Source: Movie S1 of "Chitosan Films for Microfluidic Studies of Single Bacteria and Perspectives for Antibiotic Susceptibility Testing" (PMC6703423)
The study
The authors coat glass coverslips with thin films of chitosan polymers of known chain length and degree of acetylation, mount them under microfluidic channels, and test how single bacteria behave on them, with a view to basic microscopy and antibiotic testing.

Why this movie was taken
It is part of the basic description of one coating, called C5 (156 kDa chitosan, degree of acetylation 52.2%). The cells are the laboratory strain Escherichia coli K-12, loaded in LB medium; no antibiotic is mentioned for this movie. It is a single-panel phase-contrast view, with no fluorescent marker; cells look dark on a grey background. The paper's standard set-up is a 100x objective at 25°C with one image every 3 min, which fits the 41 frames and the printed clock, running from 0 to 120 min. The scale bar is probably 2 µm, as in the matching figure.

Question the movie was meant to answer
How do E. coli cells behave on the C5 surface over time, in attachment, number, shape and arrangement?

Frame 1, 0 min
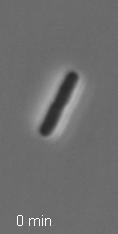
A single E. coli K-12 cell lies flat on the chitosan film at the start of what should be a growth experiment, and it already looks well advanced in its division cycle. The rod is roughly six times longer than wide, with smooth rounded poles, and its outline dips slightly near mid-cell. That dip is probably an early septum, though a slight bend could look similar in a still frame.

In E. coli generally, MreB-guided wall synthesis lengthens the rod at nearly constant width while the chromosome replicates and segregates. A ring of FtsZ then recruits the division machinery to mid-cell, where the envelope layers pinch inward and build two new poles. The cell's evenly dark, phase-dense body fits an intact envelope holding concentrated cytoplasm, with no sign of lysis.

The surface is the other half of the system. Chitosan's unacetylated glucosamine units can carry positive charge, which should attract the negatively charged lipopolysaccharide of the outer membrane; about half of C5's units are acetylated, limiting that charge. The film must hold the cell without harming it, since chitosan can also disturb bacterial envelopes. The movie tests whether this cell stays attached, elongates and divides, and how its daughters arrange themselves. One frame cannot yet show firm attachment or growth.

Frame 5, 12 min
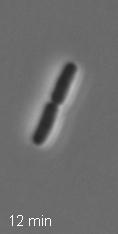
The cell is finishing division while it keeps growing, so the mid-cell dip seen at the start was indeed the division site. The notch deepens steadily until two similar-length daughters, each with a rounding new pole, meet at a narrow junction. FtsZ-guided septal wall synthesis, coupled to inward pulling of the outer membrane, probably drives this. Phase contrast cannot show whether the two cytoplasms are already sealed apart.

The pair is now about a quarter longer at nearly unchanged width, which shows active wall synthesis and argues against strong envelope damage from the chitosan. The first 3 min alone add about a tenth, twice the pace of the following steps; a longer first time gap or a focus change is likelier than a growth spurt. Measured from the junction, both old poles move outward by similar amounts. The whole pair also shifts sideways by roughly half a cell width, which could be sliding on the film or stage drift, since nothing fixed lies in view. The new poles have slipped slightly sideways past each other; growth pushing against surface drag is a likely cause, as the weakening septum becomes a flexible hinge.

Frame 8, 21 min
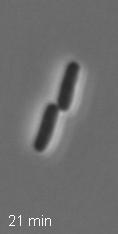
The two daughters are now probably separate cells, swinging from end-to-end toward side-by-side. Their new poles remain end to end, with a growing sideways offset, until about 15 min. They then slip past each other until they lie nearly a full cell width apart sideways and overlap lengthwise by roughly a quarter of a width, each fully rounded. A continuous rigid septum could not allow this, so amidases have probably split most of the shared septal peptidoglycan; a narrow dark contact at one edge could be a last wall link or simply touching poles.

The pair lengthens by roughly a tenth or slightly more at steady width, so wall synthesis continues through separation. The upper daughter's old pole hardly advances across the field while the lower daughter's moves outward, but the pair also shifts together by several tenths of a cell width. With no fixed mark in view, this cannot show that the film holds one end more firmly. The sliding itself is measured between the two cells and is real. In other work on E. coli between glass and agarose, adhesion concentrated at old poles puts daughters under tension and drives their rearrangement after septation (PMC5856753); whether chitosan does the same is open.

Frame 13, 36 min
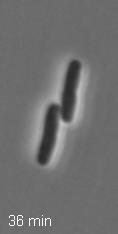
The two sisters are now independent cells, growing at almost the same rate and sliding along each other's flanks. Both lengthen by about a quarter in 15 min at steady width, which would double their length in roughly 45 to 50 min, so the chitosan film is not visibly slowing one relative to the other. Their lengthwise overlap widens from about a quarter of a cell width to slightly more than one. One sister's new pole slips past the other's, moving the contact off the pole tips, so a surviving septal wall link is now unlikely.

In both cells the upper end seems to stay put while the lower end advances, although one upper end is an old pole and the other a new pole. This is what even side-wall growth would look like if the whole pair also drifted by about half a cell width, which its shared centre does. E. coli inserts wall along its sides rather than at its poles, so even extension is expected, and the frames do not show that adhesion holds one particular pole.

By 33 to 36 min, one sister shows a shallow mid-cell dip and the other a gentle bend. These may be early septa, but are not yet clear constrictions.

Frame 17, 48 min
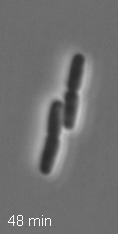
Both sisters have started a second division, so the mid-cell dip and the gentle bend seen by 36 min did mark the coming septa. One sister leads: its dip becomes a notch by about 42 min and a deep waist by 48 min, while the other only reaches a clear but shallower constriction near 45 to 48 min. The second cell trails by roughly 9 min at the same depth of constriction, which probably reflects small differences in birth size, growth or division-ring assembly.

Each waist lies almost exactly halfway along its cell. In E. coli, the Min proteins and nucleoid occlusion keep FtsZ rings away from the poles and chromosomes, so this placement suggests normal division control on the chitosan.

Both cells lengthen by about a fifth at steady width, still consistent with doubling in roughly 45 min, so side-wall growth continues during septation. Both poles of each cell move outward, as expected when wall is added along the sides and neither end is locked to the film. The sisters' overlap grows to about two cell widths, with both remaining on the film.

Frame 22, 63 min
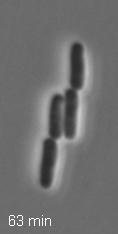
Both sisters complete their second division, turning the pair into four cells. The leading sister's waist narrows to a junction between two rounding new poles by about 54 to 57 min, and the other follows by about 60 min, keeping the short lag seen earlier. Between 60 and 63 min the new poles in both pairs slip sideways past each other, so amidases have probably cut most of the septal wall, as after the first division. A thin link could still remain.

Each lineage lengthens by about a quarter in 15 min at steady width, again giving a doubling near 45 min. Separation also comes roughly 40 to 45 min after the first, so growth and division remain matched, with no visible sign of chitosan toxicity.

The two inner daughters now lie flank to flank along almost their whole length, while the outer two are pushed outward and swing closer to parallel. Growth against surface drag probably produces this staggered array, and all four cells stay on the film.

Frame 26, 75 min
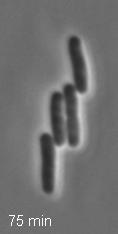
The four cells are in the growth phase between divisions, and the new sisters are sliding past each other as two generations ago. Each cell lengthens by roughly a fifth in 12 min at steady width, again close to a 45 min doubling, so side-wall synthesis continues at a similar pace in all four on the chitosan.

In both sister pairs, the new poles go from barely touching to overlapping by about two-thirds to one cell width. This makes the thin septal link I left open after the second division unlikely. All four cells also turn in the same sense, the outer ones most clearly. Probably the offset poles push past one another and apply a torque, which the film's drag slows but does not stop.

The longer inner cell shows a faint mid-cell dip by 75 min, possibly an early septum; a slight bend is still plausible. The inner cells look paler, but overlapping phase halos could explain that, and their continued growth argues against lysis.

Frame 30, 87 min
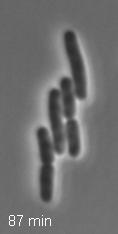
Division timing now splits within each sister pair: one sister enters its third division while the other only elongates. The longer inner cell's faint dip was a true early septum. It becomes a notch by 78 min and a narrow link between rounding, slightly offset poles by 84 to 87 min. The lower outer cell follows, with a shallow notch by 81 min and a clear waist by 87 min. Both septa lie near mid-cell. Their sisters show no clear constriction.

In other E. coli studies, cells add a similar length per cycle, so larger newborns divide sooner (PMC5895768). That could help explain the lower pair, where the dividing sister was about an eighth longer when the two separated. It fits the upper pair poorly: those sisters were almost equal in length at separation, and only the dividing one had pulled ahead by 75 min. The leader nears separation only about 30 min after the last division, so the 40 to 45 min interval does not hold for every cell.

All four cells of the last round lengthen by roughly a quarter, so the film still permits vigorous growth. Sister overlap widens to slightly more than two cell widths as growth keeps sliding them into a more compact, staggered array.

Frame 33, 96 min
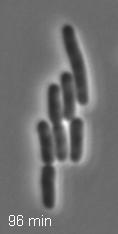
The third round of division is spreading to a third cell. The shorter inner cell starts to narrow at about 93 min and has a clear mid-cell waist by 96 min, about 12 min after the notch in its own sister, the lower outer cell, and 15 min after that in its inner neighbour, a cousin. The cousin's two daughters now look like separate cells: the lower one pivots by several degrees, its new pole swinging away from its sibling and opening a gap, so little septal wall can still join them. Crowding by neighbours probably drives this turn.

The lower outer cell's waist finishes closing by about 93 min, giving a pair with well-rounded new poles that stays end to end, so its septal wall may not yet be fully cut.

The upper outer cell only elongates, with a gentle bend but no clear notch, though it is now longer than its relatives were when they constricted. The shorter inner cell was the smallest of the four newborns, yet it constricts first. Birth size alone therefore does not explain the timing; delayed division-ring assembly or chromosome segregation is possible. All lineages still lengthen by about 13 to 20% in 9 min, so the delay is not a growth arrest on the chitosan.

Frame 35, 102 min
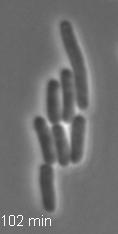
The shorter inner cell completes its third-round division, bringing the microcolony to six apparently divided cells and one undivided one. Its waist is narrow by 99 min, and by 102 min two rounded new poles lie slightly offset, the lower daughter tilting away. Closure takes about 9 min from first clear narrowing, at the fast end of the roughly 9 to 15 min seen in the other lineages, so the cells differ mainly in when the septum starts.

The lower outer pair, this cell's sister lineage, now breaks its end-to-end alignment: the new poles slip about a quarter of a cell width, so most of the septal wall has probably been cut. Neighbouring daughters also pivot, their lower ends converging, as growth pushes cells together against surface drag.

The upper outer cell lengthens by another tenth or so without a clear constriction. It is about as long as its sister's two daughters combined, so only its division lags. All cells pale together at 102 min, which suggests focus or illumination rather than lysis.

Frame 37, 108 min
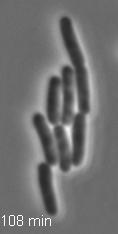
The upper outer cell is finally starting its third-round division, about 30 min after the first of its relatives. It lengthens by roughly a tenth in 6 min, and a slight mid-cell irregularity at 105 min becomes a shallow notch by 108 min. That placement suggests its Min system and nucleoid occlusion still position the septum normally. The delay was not a lasting block and came without any loss of growth, but its cause is not visible: late chromosome segregation, repaired DNA damage or slow division-ring assembly would all end in a mid-cell septum. Closure is not yet visible.

The other cells also lengthen by roughly a tenth at steady width. In the lower outer pair, the new poles slip farther apart, and the lower daughter turns by several degrees, so little septal wall can remain. The long cell's advancing lower pole meets the upper pole of the cell below it, closing the gap; the two poles sit offset, probably deflecting each other as growth works against surface drag.

Phase darkness returns by 105 min, supporting an optical cause for the earlier paling.

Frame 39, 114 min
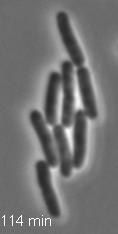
The long upper outer cell completes its delayed third-round division, bringing the microcolony to eight apparently divided cells descended from one. Its shallow notch becomes a narrow junction by 111 to 114 min, and by 114 min two rounded new poles meet there, slightly offset. Closure takes about 6 to 9 min from the first sign of a notch, no slower than the roughly 9 to 15 min in its relatives, so the delay lay in starting the septum rather than closing it. A thin wall link could remain. The two daughters begin life markedly longer than earlier newborns.

As the septum closes, the lower daughter turns by several degrees. Its old pole swings outward past the cell below, opening a wedge-shaped gap beside its inner neighbour. This supports the idea that the meeting poles deflect each other: growth probably forces one past the other, with the septum as a hinge and the film allowing sliding.

The cells together lengthen by slightly more than a tenth at steady width, a doubling nearer 40 min, so growth is not slowing as the colony crowds. The longest inner cell shows a slight mid-cell kink by 114 min, and the lowest outer cell narrows faintly at its middle; both may be early fourth-round septa, though bending is plausible.

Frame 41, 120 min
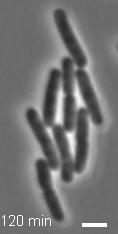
Fourth-round division begins, and again it is staggered between cells. The longest inner cell's kink was an early septum: it becomes a notch by 117 min and a narrow mid-cell junction by 120 min. The lowest outer cell also constricts, with a clear mid-cell notch by 117 min and a waist narrowed by about a quarter at 120 min, roughly halfway to closure. Its sister is almost the same length but shows no clear waist, so sisters still differ in when they start septation. The lower inner cell nearest the open edge gains a faint mid-cell dip, possibly the next septum. The colony is therefore still eight cells, with one division nearly complete and another well under way.

The cells still lengthen by roughly a tenth in 6 min. The latest-divided outer pair now shows a clearer gap at its new poles as the lower daughter keeps pivoting outward, so little septal wall probably remains.

Over 120 min, C5 has kept this lineage in a mostly single-layer array while allowing growth, division and sliding. This argues against strong chitosan toxicity here, but one microcolony cannot exclude subtler effects.

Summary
One E. coli cell founded a growing microcolony on C5. Side-wall synthesis lengthened each rod at nearly constant width, while septa near mid-cell turned length into new cells. FtsZ, positioned by Min and nucleoid occlusion, probably set those sites; none of these proteins is visible here.

The founder was already dipping at mid-cell at 0 min, and its daughters looked separate by about 21 min. Second septa deepened from about 42 min, giving four cells by 60 to 63 min. The third round spread out, with the first notch at about 78 min and the last junction closing at 111 to 114 min, giving eight. By 120 min one of these was nearly divided again and another about halfway.

Total cell length rose roughly sevenfold, an average doubling of 43 to 45 min that did not slow with crowding, even while division timing scattered. After each septum was cut, sisters pivoted and slid alongside each other, probably because growth pushed against neighbours and surface drag. This built a staggered, single-layer array.

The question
The movie answers the question partly. Number, shape and arrangement are clear for this lineage: one cell (0 min) becomes two (36 min), four (75 min) and eight (114 min), with two dividing again (120 min). Cells stay smooth, phase-dense rods, with one unusually long but still growing (102 min). They lie flat in a staggered sheet, sliding and turning.

No lineage member leaves the film, so C5 retains cells without locking them in place. The initial landing, adhesion strength and resistance to flow are not shown, and without a fixed mark in view small movements of the whole colony cannot be told from stage drift. With one microcolony and no uncoated control, the movie argues against strong toxicity but cannot exclude mild effects. In other work on E. coli with dissolved chitosans, only those of about 12% acetylation inhibited growth (PMC6164843), far below C5's 52%. A companion movie of the same coating shows most attached cells multiplying, but one that stays undivided and barely changes length beside them, so not every cell behaves like this founder.

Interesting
1. The upper outer cell divided about 30 min after its earliest relative. It added about twice the length its relatives added in that cycle, yet closed its septum in 6 to 9 min, no slower than the others. Septum initiation was probably delayed, perhaps by late chromosome segregation, DNA damage or slow ring assembly. The delay is certain; its cause is not. FtsZ, nucleoid and SOS reporters, across many lineages on C5 and agarose, would test this.

2. Sisters repeatedly started septation at different times, and length at birth explains little of it. In the third round the lower pair's longer newborn led, but the upper sisters were equal at separation and still septated about 30 min apart, and the smallest newborn of all divided before the last one. In the fourth, the lowest outer sisters had similar lengths and still differed. I am fairly confident that size is only part of the cause here. Tracking birth size and added length in hundreds of cells would test it.

3. Cells pivoted and left wedge-shaped gaps instead of packing tightly (102, 120 min). Local adhesion may resist growth forces: between glass and agarose, E. coli holds on most strongly at its old poles, which shapes the colony (PMC5856753). Post-division pivoting alone could also do this, and this movie does not show which pole is held. I am fairly unsure. Varying chitosan acetylation, or using mutants lacking fimbriae or flagella, while measuring sliding against fixed beads would help.

